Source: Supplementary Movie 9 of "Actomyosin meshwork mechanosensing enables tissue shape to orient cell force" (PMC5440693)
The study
The authors change the shape of the contracting ventral tissue of living Drosophila embryos, genetically or by laser cutting, during ventral furrow formation (the folding inward of a strip of ventral cells), and test whether this affects apical actomyosin and the direction of tension.

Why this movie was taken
It is one of the laser-cutting tests in a control embryo of normal ellipsoid shape (Ctr-RNAi, shRNA against Rh3, a gene not expressed in the early embryo). Two vertical incisions, each 50 µm long, are made repeatedly (about every 30–60 s) with a 2-photon laser to lower mechanical resistance along the anterior–posterior axis; yellow lines mark the cuts. Green is sqh::GFP, the myosin II regulatory light chain. Yellow arrows are the authors' pointers to myosin. Single panel, ventral surface view, anterior left, posterior right; maximum intensity projection of the apical signal. The printed clock runs from 0 to 13 min. No scale bar is stated.

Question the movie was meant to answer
How is apical myosin arranged over time in the cells between the two cuts, and how does it compare with myosin elsewhere in the field?

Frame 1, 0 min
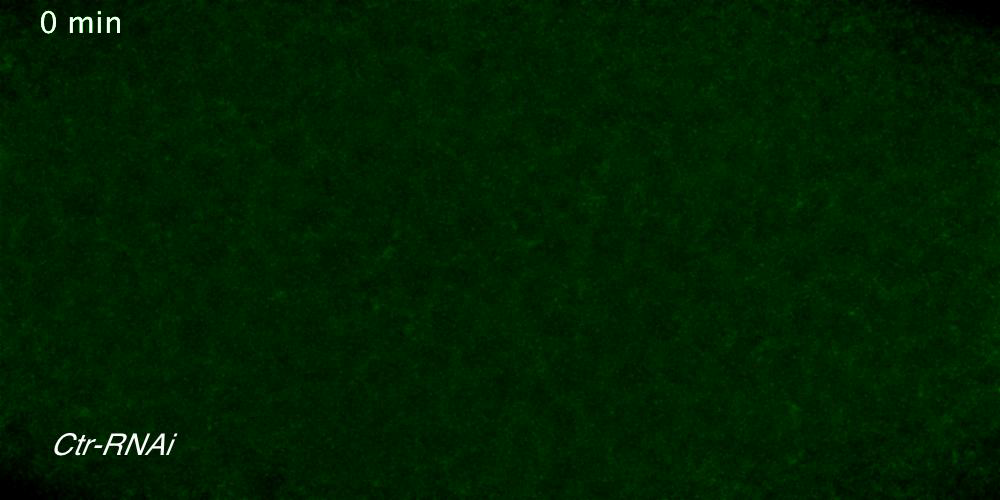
The ventral epithelium of this embryo is a single sheet of newly formed columnar cells, and a strip along its midline, the presumptive mesoderm, is about to fold inward. Other work shows that Twist and Snail drive this through Fog and T48 signalling, which activates RhoGEF2, Rho1 and Rho kinase at the apical surface. Myosin II then gathers there in pulses, pulls on actin anchored at adherens junctions, and links from cell to cell into a tissue-wide network. Because the strip is long and narrow, the tissue resists shortening along the anterior–posterior axis more than across it; tension normally becomes highest along that long axis, and myosin fibres tend to align with it. The two cuts should relieve that lengthwise resistance locally, testing whether mechanics, rather than fixed cell polarity, orients the network.

At 0 min the mesoderm has not yet assembled a contractile apical network. Sqh::GFP is weak and nearly uniform, with only scattered faint specks, no fibres and no brighter midline strip marking the future furrow. Those specks may be small early myosin clusters. No incisions are marked yet, so this frame serves as the baseline: the future inter-cut cells have no visible myosin bias that sets them apart from their neighbours.

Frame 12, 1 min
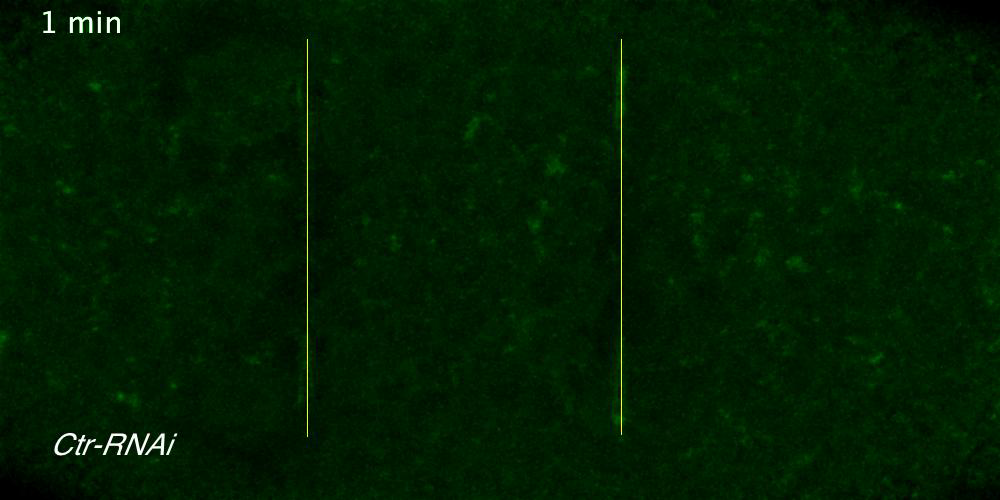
The mesodermal cells are starting to gather apical myosin. Sqh::GFP, nearly uniform at baseline, now forms scattered clusters roughly the size of part of a cell apex. Individual clusters brighten, fade and reappear elsewhere within the minute, consistent with early pulses of Rho1/Rho-kinase activity pulling myosin and actin together in single cells. They are not yet joined into fibres or a supracellular network.

Both incisions were first made within seconds of the start, as this began, and are being repeated now. After the first round, bright streaks appeared along parts of both cut lines almost at once and then partly faded. That is too abrupt for wound-healing myosin and is more likely laser-altered material. The cut edges do not visibly spring apart, so the sheet is probably under little tension so far, although a membrane signal would be needed to measure recoil.

Clusters occur between the cuts as well as anterior and posterior to them, with no clear common orientation. Cells between the incisions can therefore still recruit myosin, but no effect of the cuts on its alignment is visible yet.

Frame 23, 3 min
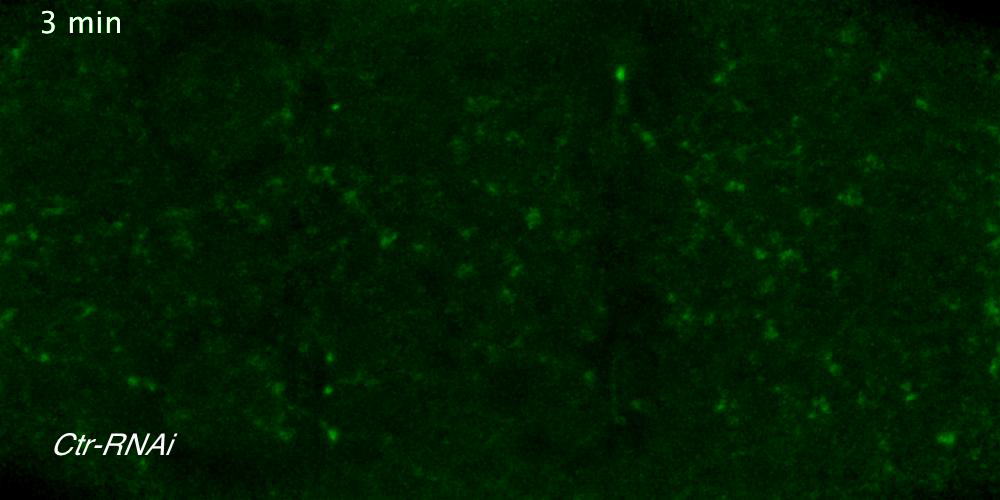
The mesodermal cells are recruiting more apical myosin, but each still works largely on its own. By 3 min, Sqh::GFP foci are more numerous and brighter than at 1 min, probably because Rho1/Rho-kinase activity is rising as the Fog/T48 pathway takes hold. Posterior to the cuts, one short strand running roughly along the anterior–posterior axis appears and then condenses within about a minute into two compact foci. This fits a local actomyosin pulse contracting and coalescing, not a lasting supracellular fibre.

Between the incisions, foci were sparse after the first cut and have since increased, so these cells keep their ability to recruit myosin after repeated cutting. Near the midline they now match the posterior tissue; toward the flanks they remain sparser. Neither region has a clear shared orientation.

The posterior cut line stays dim, but near the midline the anterior one already holds about as much myosin as the cells between the cuts, so cells there may have escaped part of the damage. Compact bright spots formed near the cut ends after the second round of cutting and before the third, at about 2 min. Their delay allows for a local wound response, though laser-altered material remains possible; they should not be counted as furrow myosin.

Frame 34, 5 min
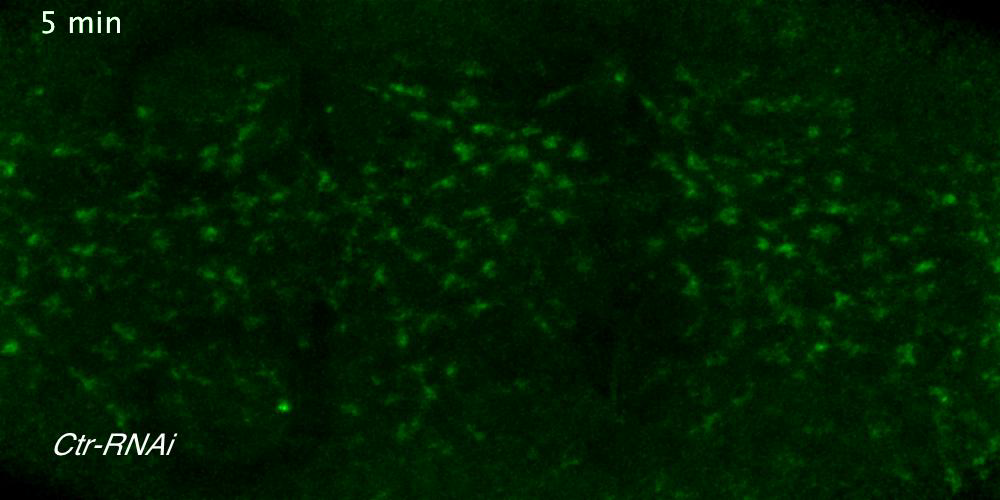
The mesodermal cells are moving from sparse, flickering pulses to sustained apical myosin accumulation, and the strip has begun to narrow. Most of the rise in Sqh::GFP came during minute 4: clusters brightened and multiplied across the ventral tissue, and several now persist from frame to frame. Myosin is probably loading faster than each pulse disperses it. Clusters on the two flanks moved toward the midline at about 1.5–3 µm/min, and narrowing sped up from roughly 10 to 16% per minute, so these separate clusters already pull on the sheet.

Between the incisions, cells on one side of the midline have caught up and now carry clusters at least as bright and dense as those outside. Cells on the other side, near the posterior cut, still lag. The posterior lane is nearly empty of myosin along most of its length, probably from damage or local bleaching. The anterior lane is empty only toward its ends: near the midline cells there carry clusters, so the anterior cut has not removed all contractile coupling.

Clusters are also lining up into short, broken rows. Some run obliquely near the cut ends, possibly because tension is being rerouted around the incisions. Most inter-cut clusters remain compact, without a shared axis, and neither region yet has a continuous supracellular network.

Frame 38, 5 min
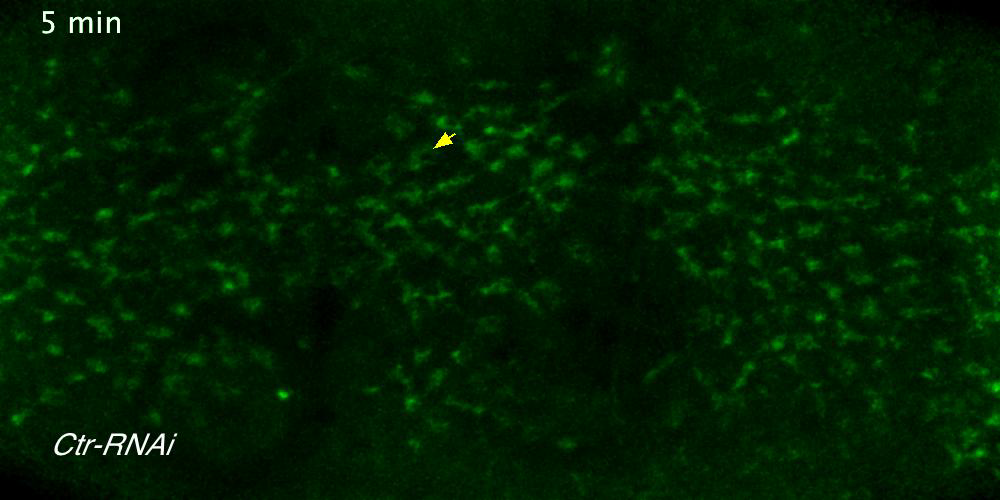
The mesodermal cells are starting to join their separate myosin clusters into short multicellular strands while the sheet keeps contracting. In the posterior tissue, neighbouring Sqh::GFP clusters lengthened and bridged into a strand along the anterior–posterior axis that lasted through the interval, although many clusters there remain compact.

Between the incisions, cells near the midline also gained myosin and linked clusters, into a mixture of short oblique and lengthwise strands and small branched patches. At the authors' arrow, a nearly empty spot acquired a faint, compact patch. Cells beside the posterior cut still lag. Overall, inter-cut myosin is about as lengthwise as that in the posterior tissue beside the cut, so no convincing difference in fibre direction has appeared.

A difference in shape change is appearing first. The inter-cut patch is shortening along the axis by about 15% per minute as well as across it by about 19%. In the study's uncut control embryo the strip narrows with almost no lengthwise shortening (Supplementary Movie 5), so the cuts have probably already lowered lengthwise resistance. Tissue anterior and posterior to them shortens lengthwise too, by about 10% per minute, so it is not mechanically untouched. The oblique row near the anterior cut largely faded, which weakens the suggestion of rerouted tension there.

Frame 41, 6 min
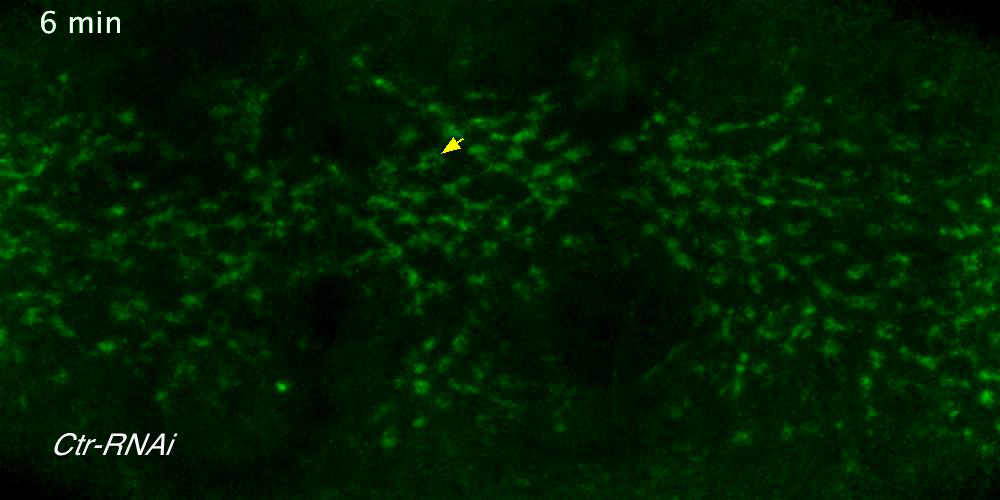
The cells between the incisions are linking their myosin into a branched mesh and drawing in along both axes of the tissue. Near the midline, neighbouring Sqh::GFP clusters meet through lengthwise and oblique strands around small myosin-poor spaces, and the faint patch at the authors' arrow has opened into a small ring or hook. The patch shortens by about 17% per minute along the axis and 22% across it, whereas the posterior tissue shortens almost only across. This is what I would expect if cutting lowered lengthwise resistance.

Fibre direction does not yet show the same contrast. Several lengthwise strands persist posterior to the cuts, but inter-cut links are on average just as lengthwise, and at the posterior tissue's lateral edge cells gained clusters in short rows across the axis. The mesh should not yet be read as loss of alignment.

Beside the posterior cut, the myosin-poor cells now form a broad zone about 16 µm long. In the study's companion cut embryo with labelled membranes, such cells are stretched lengthwise between patch and cut (Supplementary Movie 8); the same probably happens here. An oblique row also formed beside the anterior cut, suggesting that tension near the cut ends may be redirected, though such rows have proved short-lived.

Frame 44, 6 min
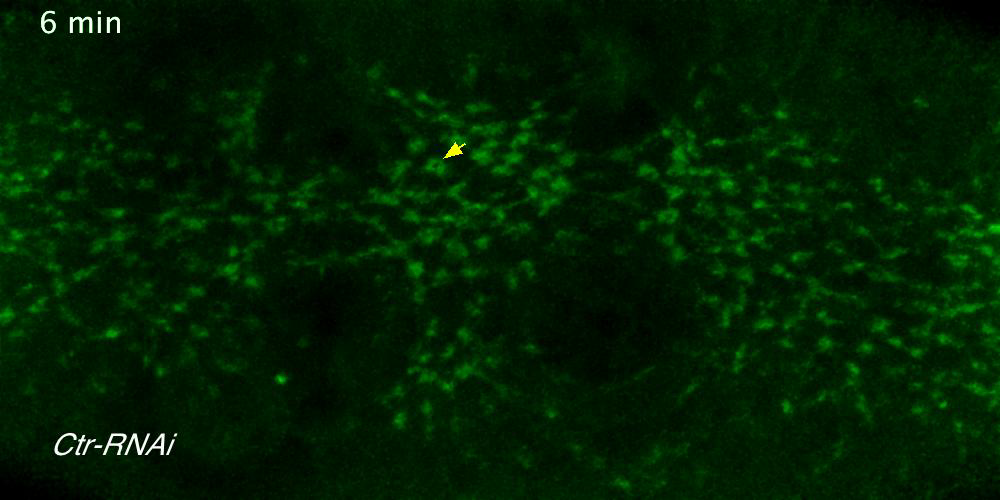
The mesodermal strip keeps narrowing while the cells between the cuts contract along both axes. Sqh::GFP clusters on both flanks shifted steadily toward the midline, in the inter-cut patch and in the tissue on either side, as expected when contracting apices draw the sheet inward; the furrow itself is not yet visible. The patch also shortens lengthwise, by about 19% per minute, nearly as fast as it narrows. Posterior clusters crept anteriorly while anterior clusters moved posteriorly, so this is lengthwise shortening of the strip, not drift of the whole embryo; outside the cuts its rate is only about 5% per minute.

Between the incisions, the cells kept a branched mesh and drew it into denser, blockier patches. The ring at the authors' arrow tightened into a compact patch, so it was probably one phase of a local pulse. Far posterior cells carry the more lengthwise strands; those next to the posterior cut are no more aligned than the patch.

Near the midline, clusters that had occupied the anterior cut lane since about 3 min are now drawn into a lengthwise strand across it, and fainter strands cross the posterior lane. Some mechanical coupling therefore probably survived there, so the isolation looks partial.

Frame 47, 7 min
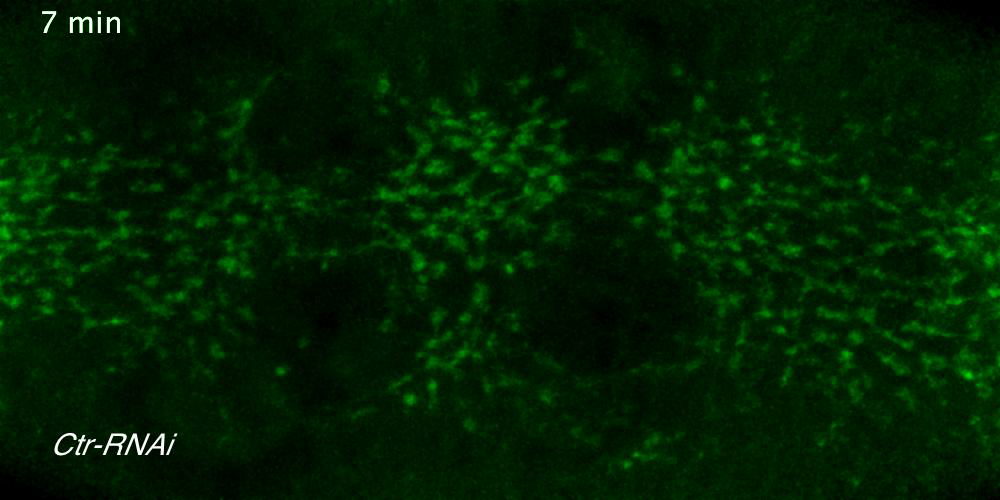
The mesodermal cells are now joining their myosin across cell borders, and the network begins to differ with distance from the cuts. In the far posterior tissue, neighbouring Sqh::GFP clusters lengthened and bridged into several roughly parallel rows along the anterior–posterior axis, and similar strands strengthened at the far anterior. Lengthwise alignment is emerging where lengthwise resistance is probably best preserved. The tissue immediately beside the cuts, although not itself cut, remains about as mixed as the inter-cut patch.

Between the incisions, cells packed their myosin into a denser mesh of short oblique and lengthwise links around small gaps, without comparable parallel rows. The patch shortened on both axes again, by about 15% per minute along the axis and 21% across. Anterior and posterior tissue also shortened lengthwise, by about 10–13% per minute, so the cuts probably relieve tension beyond the patch itself.

Faint lengthwise strands still span both lanes near the midline, supporting incomplete isolation. A thin arc also extended along the lateral margin of the posterior cut's myosin-poor zone, perhaps redirected tension or an early wound response.

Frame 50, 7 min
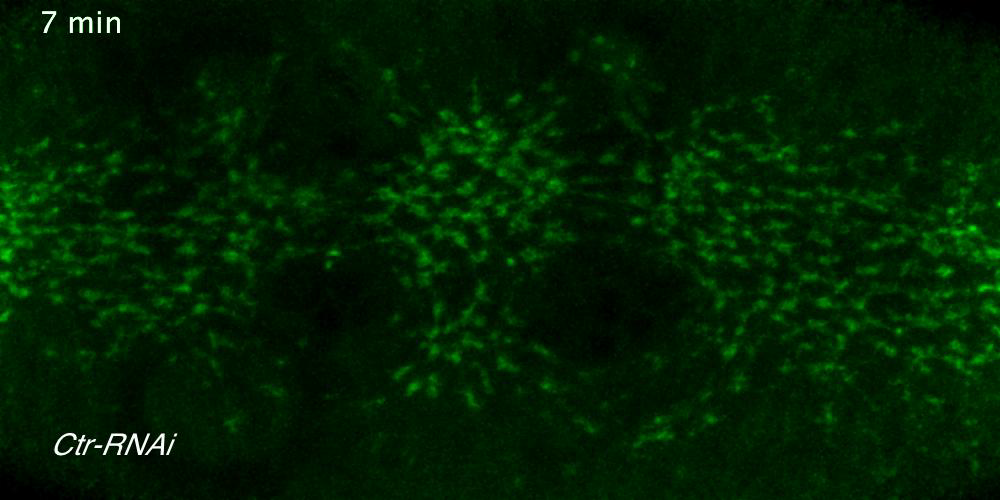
The cells between the incisions are now pulling on their surroundings from several sides. Near the midline they keep a branched mesh, but at both lateral edges of the patch, Sqh::GFP clusters stretched into short spokes pointing outward, making the patch roughly star-shaped. Actomyosin tends to align with local tension, so this radial edge suggests a patch contracting more equally in all directions, as expected if the cuts lowered lengthwise resistance. Its shape change agrees: it is shortening by about 12% per minute along the axis and 16% across it. Tension itself is not measured here.

Posterior to the cuts, cells joined clusters near one flank into a longer lengthwise strand, while others stayed compact or short. The inter-cut mesh has become less lengthwise than the far anterior and far posterior networks. Directly beside the anterior cut, however, cells hold a mesh as mixed as that in the patch.

The thin arc beside the posterior cut faded, but broken oblique rows now curve around that end farther laterally, and small clusters appeared near its opposite end. Redirected tension or wound-induced myosin could explain both. Faint strands still cross both lanes, so isolation remains partial; the anterior strands dimmed slightly, and compact bright spots beside them may be laser damage.

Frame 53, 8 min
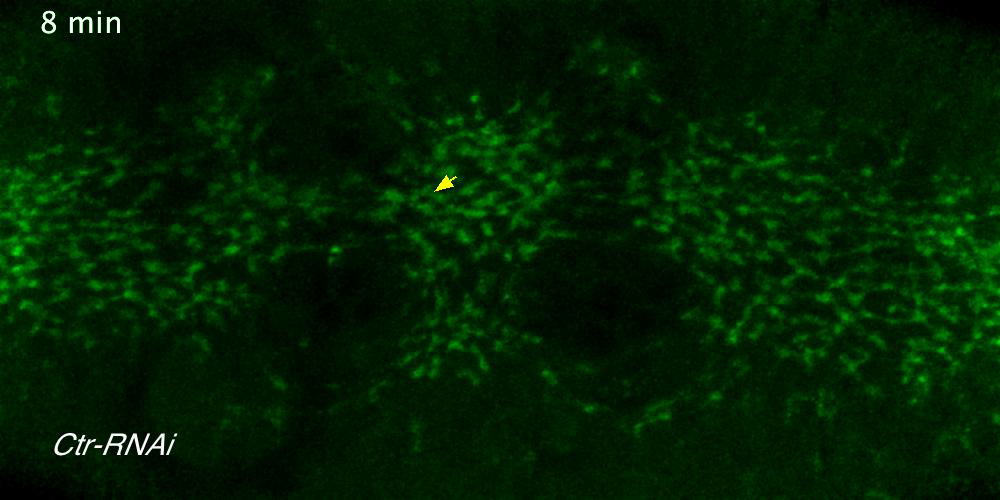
The mesodermal cells are pulling the sheet toward the midline and knitting their myosin into a more continuous network. Sqh::GFP clusters on both flanks moved steadily inward in all three regions. The patch between the incisions shrank along the axis by about 14% per minute as well as across it by about 17%, and its outward spokes drew in. Contracting nearly equally on both axes is the response expected of cells freed from much of their lengthwise resistance. At the authors' arrow, they keep a mesh of short oblique and lengthwise links with no dominant direction.

Posterior to the cuts, cells near the midline hold lengthwise strands. More laterally, neighbouring clusters joined through oblique branches, and cells at the margin gained a new patch of myosin, probably because activation is spreading outward or these cells began pulsing later. Alignment therefore varies within this tissue. Far anterior cells show the clearest lengthwise network and the strongest contrast with the inter-cut mesh.

A lengthwise strand still spans the anterior lane and has brightened, and fine strands cross the posterior lane. Some coupling probably persists despite the cuts.

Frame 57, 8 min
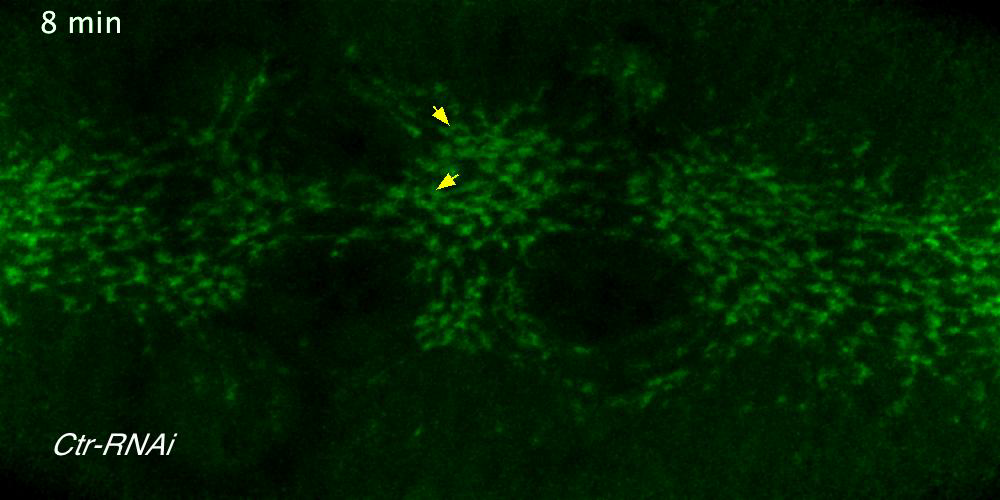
The mesodermal cells are tightening the sheet, bringing existing strands closer together more than turning new ones onto the axis. In the posterior tissue, Sqh::GFP clusters near the midline merged into a bundle of closely spaced lengthwise strands, and the lateral clusters kept moving inward. This fits lengthwise tension where the tissue remains intact, but because more lateral cells still hold compact clusters, the posterior network as a whole did not become more aligned.

Between the incisions, the patch again shrank along the axis, by about 12% per minute, as well as across it, by about 21%. At both authors' arrows cells keep a dense mesh of short links in mixed directions, so continued contraction has not produced parallel cables there.

Around the myosin-poor cut zones, cells sharpened their oblique rows: paired strands now arch around one end of the anterior zone, and strands run across the axis along the inter-cut side of the posterior zone. Their persistence makes flicker unlikely, but redirected tension and an early wound purse string both remain possible. The strand across the anterior lane became more continuous, so isolation is still incomplete.

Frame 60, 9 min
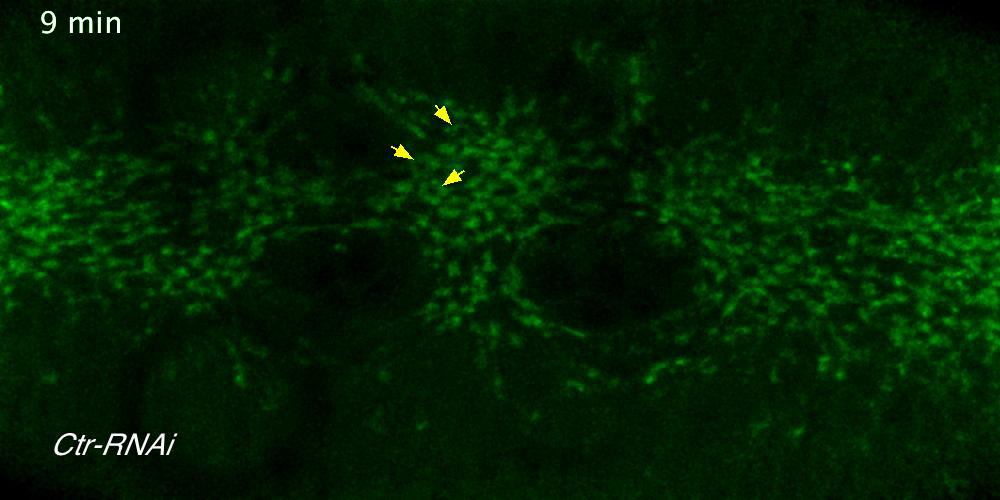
The mesodermal cells keep drawing the sheet toward the midline, while cells bordering the posterior cut build a more continuous myosin edge. Sqh::GFP there sharpened step by step. Next to the midline, short links joined into a branching strand along the myosin-poor zone, and on the lateral side a row at the patch corner extended posteriorly as a thin strand. The zone is now a smoother oval, slightly narrower across the axis but still about 18 µm long. That could be an early wound purse string, or tension from the contracting patch channelled around damaged cells; closure along both axes would favour the purse string.

Between the incisions, the patch shrank by about 19% per minute across the axis and 11% along it, so the near-equal contraction is giving way to one dominated by narrowing. At all three authors' arrows cells keep a mesh of short, mixed-direction links around small gaps. The posterior midline bundle lost some definition, so the contrast in alignment did not grow. The strand across the anterior lane persists, probably maintaining some lengthwise coupling.

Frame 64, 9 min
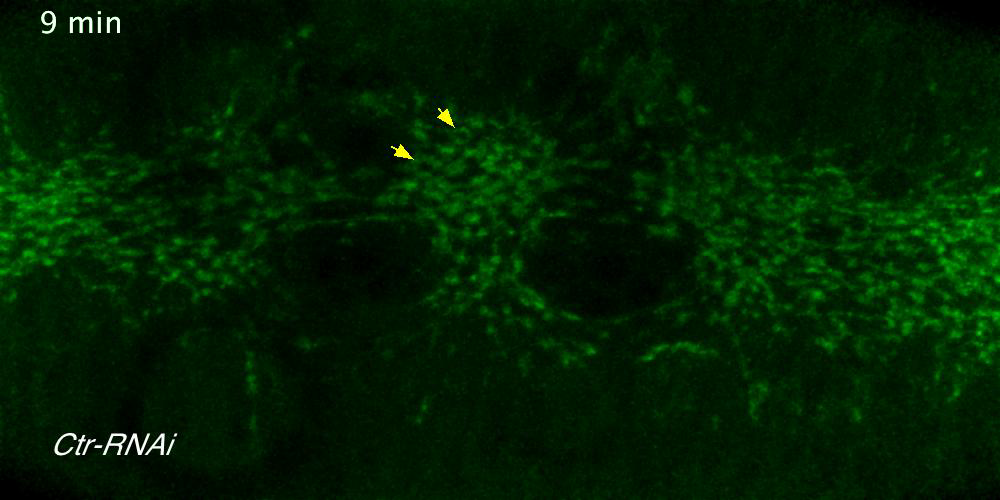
The mesodermal cells continue to draw the sheet toward the midline, and the myosin edge around the posterior cut has become nearly continuous on its lateral side. The thin strand from the patch corner lengthened along the myosin-poor zone and now reaches the posterior tissue as a fine arc. Farther out, separate clusters fused into a short curved cable. The zone has not shortened along the axis, so convergence of the tissue and tension carried around the damage explain its shape at least as well as a wound purse string.

Between the incisions, the patch narrowed again across the axis, twice as fast as it shortened along it, and its lateral spokes largely withdrew; at both remaining arrows cells keep a mixed-direction mesh. Posterior cells drew their lateral clusters inward, and near the midline Sqh::GFP forms finer, closely packed strands. These remain more lengthwise than the patch only farther posteriorly; next to the cut, posterior cells are no more aligned than those between the cuts.

Lateral to the anterior cut, a broken row of myosin now runs across the axis, possibly along cell borders stretched toward the midline. The strand across the anterior lane persists.

